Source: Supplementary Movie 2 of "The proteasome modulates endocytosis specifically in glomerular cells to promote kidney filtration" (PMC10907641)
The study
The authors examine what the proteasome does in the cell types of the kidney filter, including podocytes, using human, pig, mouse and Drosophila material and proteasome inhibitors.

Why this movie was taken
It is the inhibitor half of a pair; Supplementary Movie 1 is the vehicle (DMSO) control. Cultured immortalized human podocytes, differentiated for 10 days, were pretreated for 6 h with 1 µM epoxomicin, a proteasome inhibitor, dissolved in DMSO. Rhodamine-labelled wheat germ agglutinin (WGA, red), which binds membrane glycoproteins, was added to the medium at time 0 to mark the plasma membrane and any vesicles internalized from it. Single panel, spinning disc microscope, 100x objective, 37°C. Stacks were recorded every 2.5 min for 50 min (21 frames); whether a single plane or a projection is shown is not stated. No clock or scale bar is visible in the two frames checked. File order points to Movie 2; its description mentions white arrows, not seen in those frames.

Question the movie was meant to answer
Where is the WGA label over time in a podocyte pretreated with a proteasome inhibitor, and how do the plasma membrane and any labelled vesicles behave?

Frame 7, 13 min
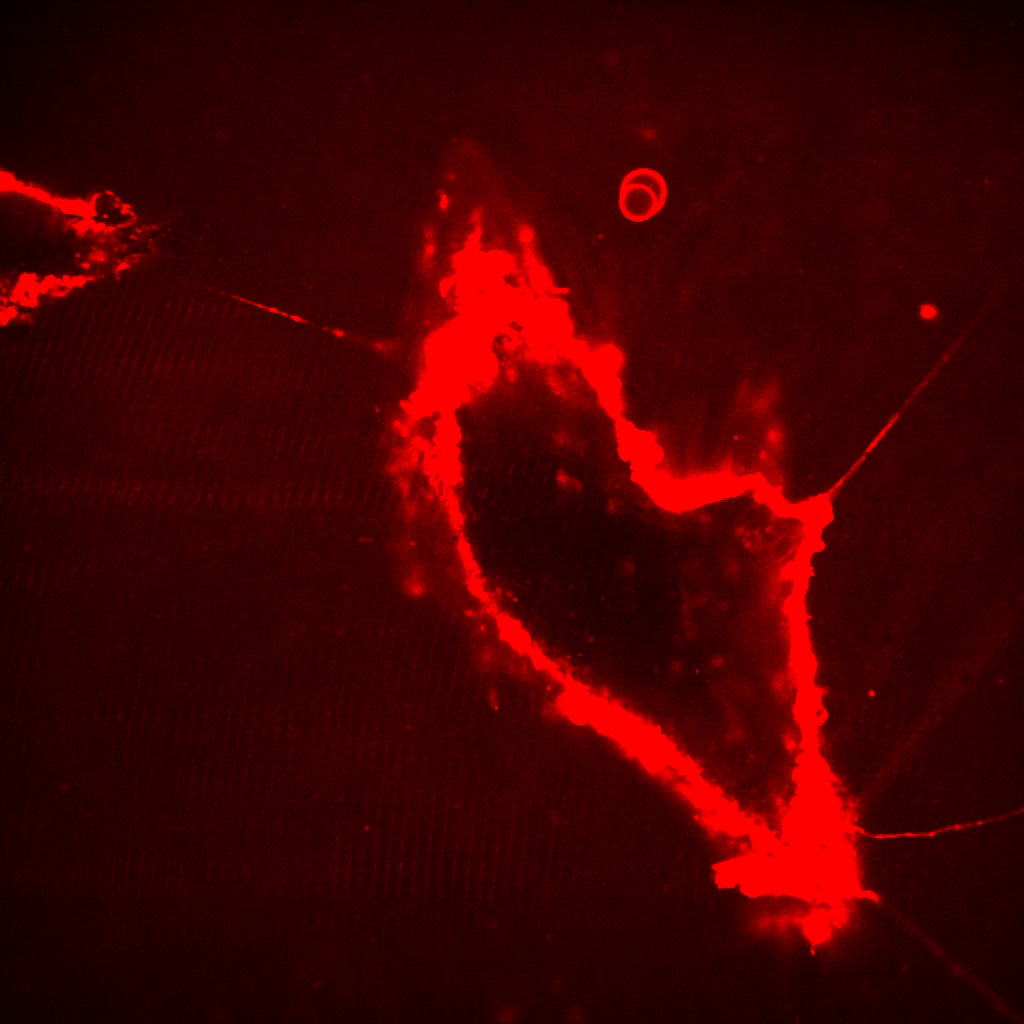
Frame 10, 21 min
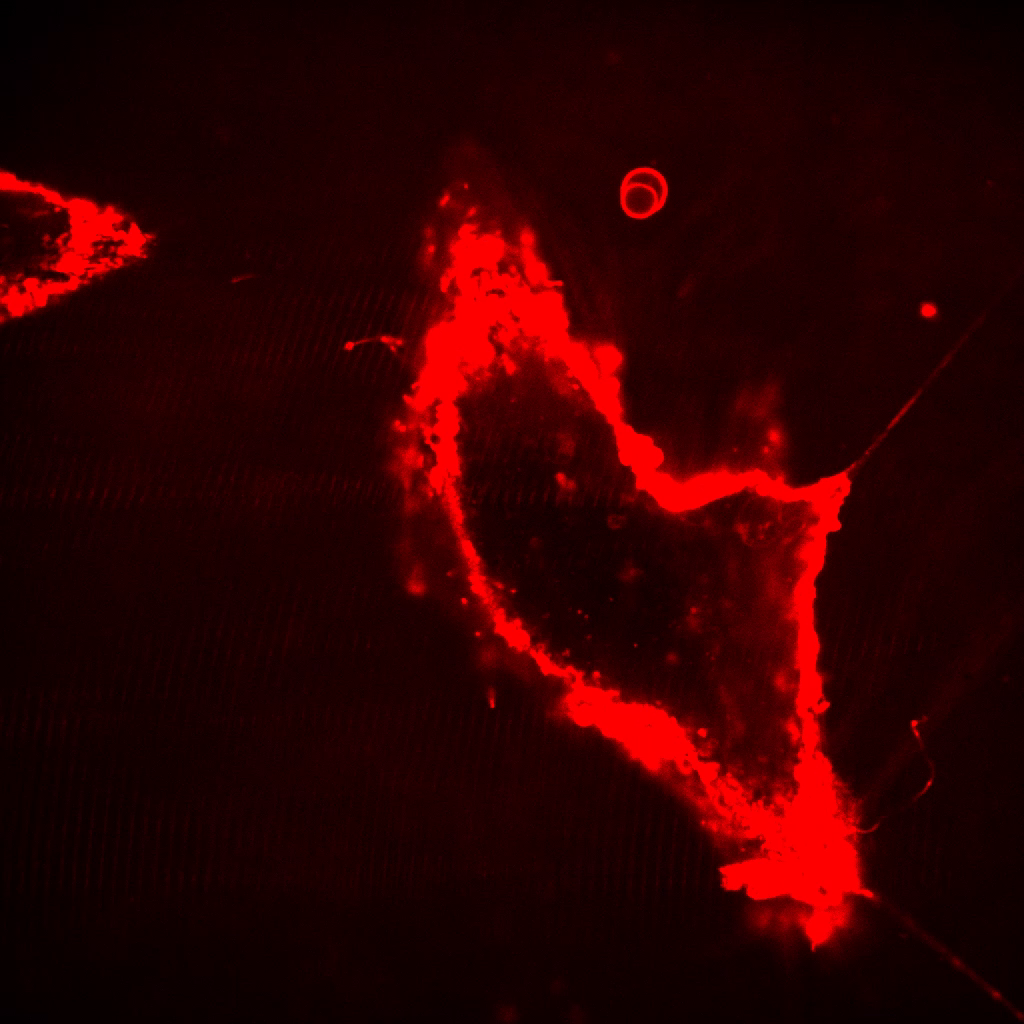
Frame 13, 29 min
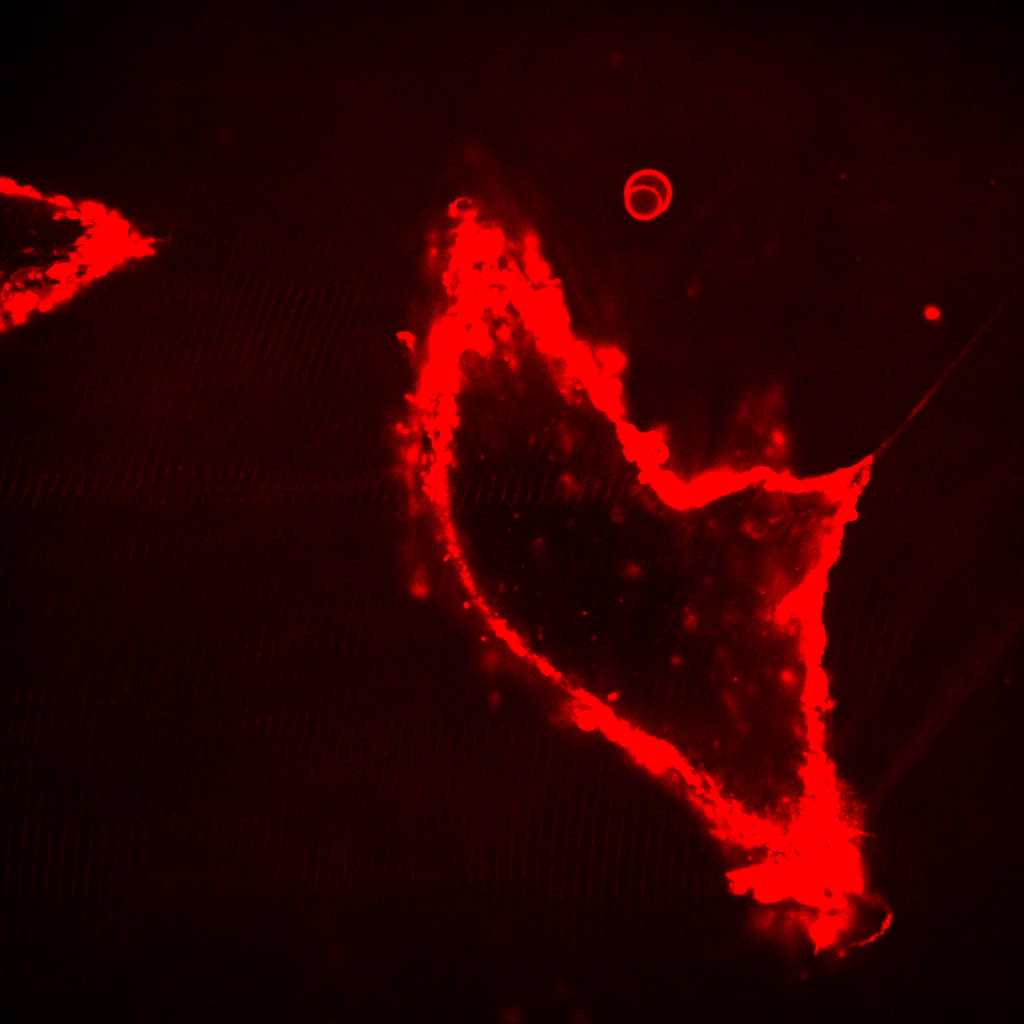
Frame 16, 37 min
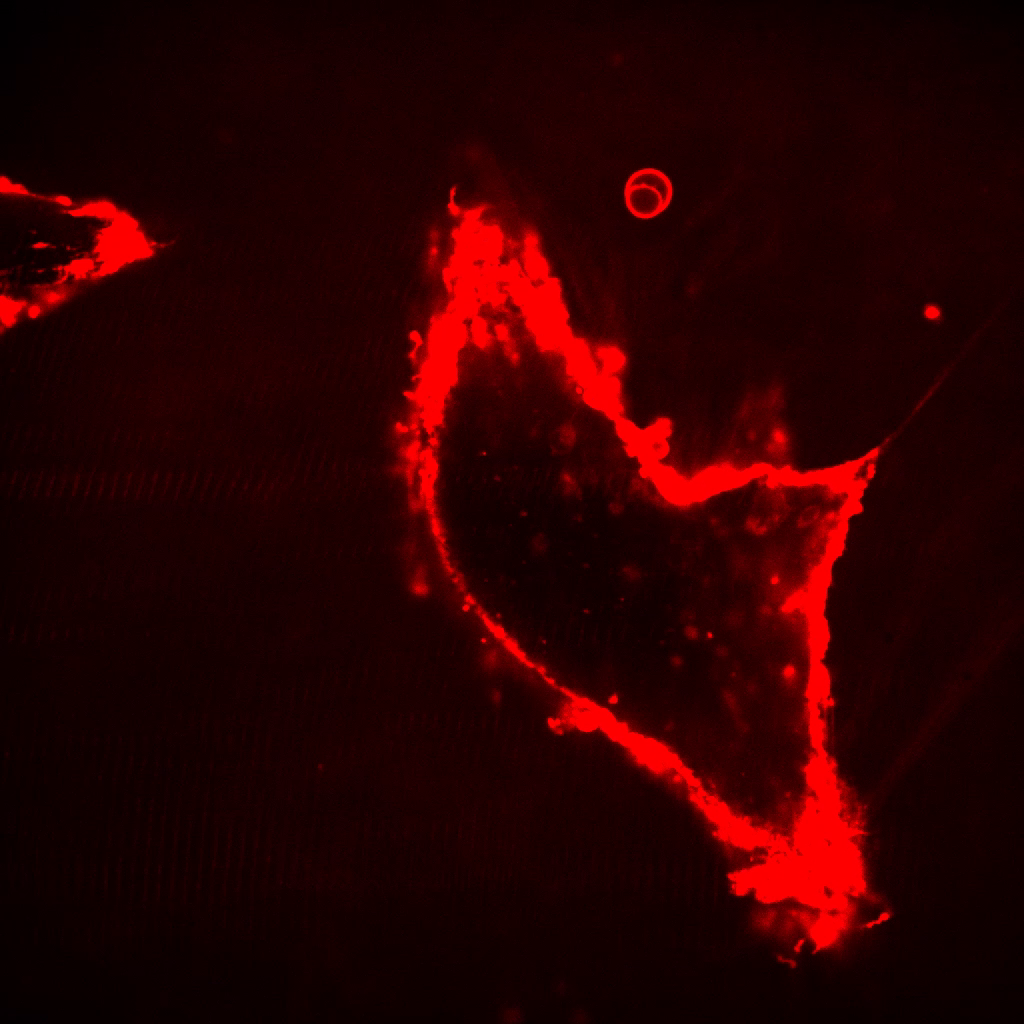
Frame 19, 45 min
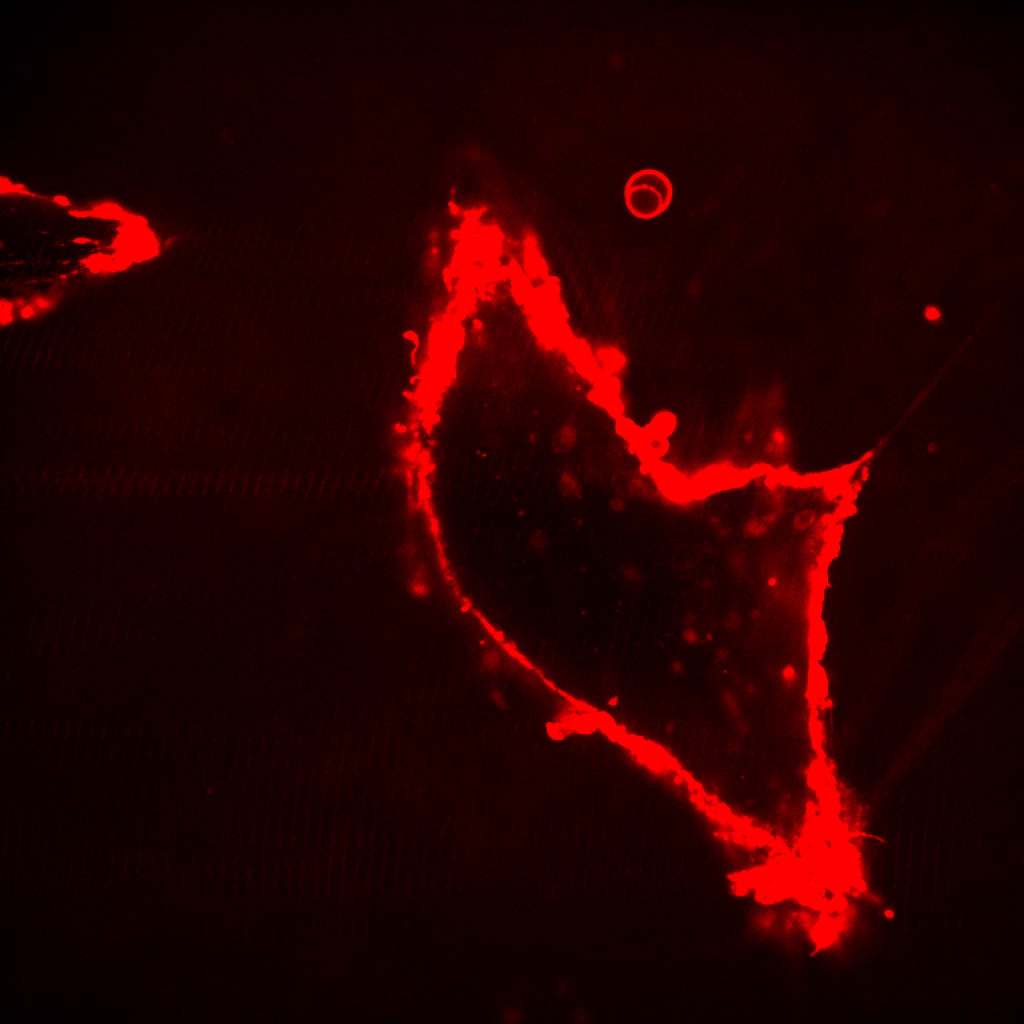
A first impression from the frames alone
Interior WGA bodies appear fixed to the substrate rather than to the moving cell. Seen: from 11 to 50 min, a pair of faint bodies below the apex keeps its spacing and shifts only slightly. By eye the shift has about the same direction and size as that of the remnants outside the far flank and of the free ring and dot, which suggests small stage drift. In the same period the corner advances and retreats and the neighbour-facing edge bows out. Known: endosomes in living cells normally make directed or diffusive movements. Inference: some candidate vesicles may be ventral membrane structures, such as adhesion-linked invaginations, flat clathrin plaques or label trapped beneath the cell. If so, counting interior dots would overestimate uptake after epoxomicin, and the low mobility would not by itself show stalled trafficking.

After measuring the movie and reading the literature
Few interior bodies stay still; depth unproven
In one kidney cell treated with a proteasome blocker, three of ten followed membrane-labelled structures stay nearly still against debris on the glass for the last 17 minutes, but the cell edge nearest two of them is also still, so the movie cannot tell whether they are stuck to the bottom membrane or are stalled vesicles inside the cell.

The test that would decide this, whether the bodies sit in or above the bottom membrane and whether a wash removes them, cannot be run on this movie. The test that could be run, substrate against cell, did not separate the two for A and B.

The reader proposed that faint bodies inside an epoxomicin-treated podocyte are fixed to the glass and might be bottom-membrane structures rather than endosomes. The pixels support part of this. The free ring and dot move together and give a clean drift measure. With drift removed, 3 of 10 followed structures (A, B and an oblique streak) stay within 0.7-2.2 px over the last eight frames by one tracker and within 3 px by another, about as still as an outside remnant. The left edge and corner moved by tens of pixels, so the method sees movement.

But 6 of 10 moved 5-11 px in the same frames, including the vesicle I match to the paper's arrow. Body A itself shifted about 12 px before frame 14, and the A-B spacing settled only then. The cortex nearest A moved no more than 2 px, and that beside B was nearly still after frame 14. A vesicle held by quiet cortex or stiff cytoplasm would look the same as one held by the glass.

In the vehicle cell little inside persists: 31 of 338 large and 252 of 1914 small spots are found again one frame later, against 87 of 109 and 163 of 333 after epoxomicin, while outside texture does persist. This is one cell each, so cause is untested. Small puncta are also steadier, so a general loss of movement explains more than a special bottom-membrane class.

C is a hollow ring about 2 um across; A and B include ring-like lumens. That argues against flat clathrin plaques, which are static on stiff surfaces. It suits macropinosome-like vacuoles or ventral dilations, but published dilations vanish within about 3 min. Proteasome inhibition holds other cargo in early endosomes.

The paper already reports that the few large vesicles move little and shows one in Fig 6C. Its Suppl. Fig. 13 legend allows that cargo sticks to the membrane and fails to enter, for other cargo in primary cells. In what I read it does not place the large WGA bodies in depth, although z-stacks were recorded. The caution is fair, but ventral location is inference, at about one in five.

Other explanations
1. Ventral invaginations open to the surface, or vacuole-like dilations (about 22%). For: A, B and the streak match debris and R1; 2-3 um size; early label; lumens. PMC4490354 describes ventral spherical-cap dilations of about 2 um. Against: those are eliminated within about 3 min, these last at least 17 min; A and C moved. Slowed resorption under epoxomicin is untested.
2. Label or debris trapped beneath the cell (about 10%). Fits fixed position, best for the streak; A's reshaping and the lumens argue against it for A and B.
3. Flat clathrin plaques or reticular adhesions (about 5%). For: static on stiff glass (PMC6148028). Against: lumens, 2-3 um size, and A and C moved.
4. Image artefact (about 3%). Drift is real and was removed. Body sharpness does not follow ring sharpness (correlations -0.39 to 0.16; streak 0.63), which neither supports nor excludes a shared focal plane. Fine oblique stripes look like an imaging pattern and were not counted as bodies.
Not a separate mechanism but an unresolved confound: A and B may be held by the cell, because their nearest cortex is nearly still too.

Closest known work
Nearest: PMC10907641 (source, passages opened): same experiment and same reduced vesicle motility. Left as new here: registration on debris, showing 3 of 10 structures still and 6 of 10 drifting, and that substrate and cortex cannot be separated for A and B.
PMC4490354 (passages opened): ventral dilations about 2 um wide at the cell-substrate interface; similar size, but gone in about 3 min, after osmotic change, no proteasome inhibition.
PMC6148028 (passages opened): static clathrin plaques on stiff substrates; same immobility, different structure.
PMC3355089 (passages opened): MG132 or epoxomicin holds virus cargo in EEA1 early endosomes of endothelial cells; supports stalled endosomes; different cargo and cell.
Abstracts only: PMC10225744, PMC2731173, PMC9944300, PMC3072527.

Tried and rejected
Debris centroid boxes were misplaced, replaced by template tracking. Control drift by one box failed on moving fibres; the median of three was used. An early control mask leaked outside the cell, replaced by hand polygons. The centroid tracker slid onto the bright edge for R2 and the near-flank vesicle; template or spot tracking was used instead. Template tracking of the neighbour cell failed (minimum NCC 0.30) and is not used. Focus sharpness was uninformative on depth. Collective stretch p=0.07. Contrast for frames before 7 used frame-7 positions and is not used as arrival time. The ten structures were picked by eye, so 3 of 10 is not an unbiased fraction.

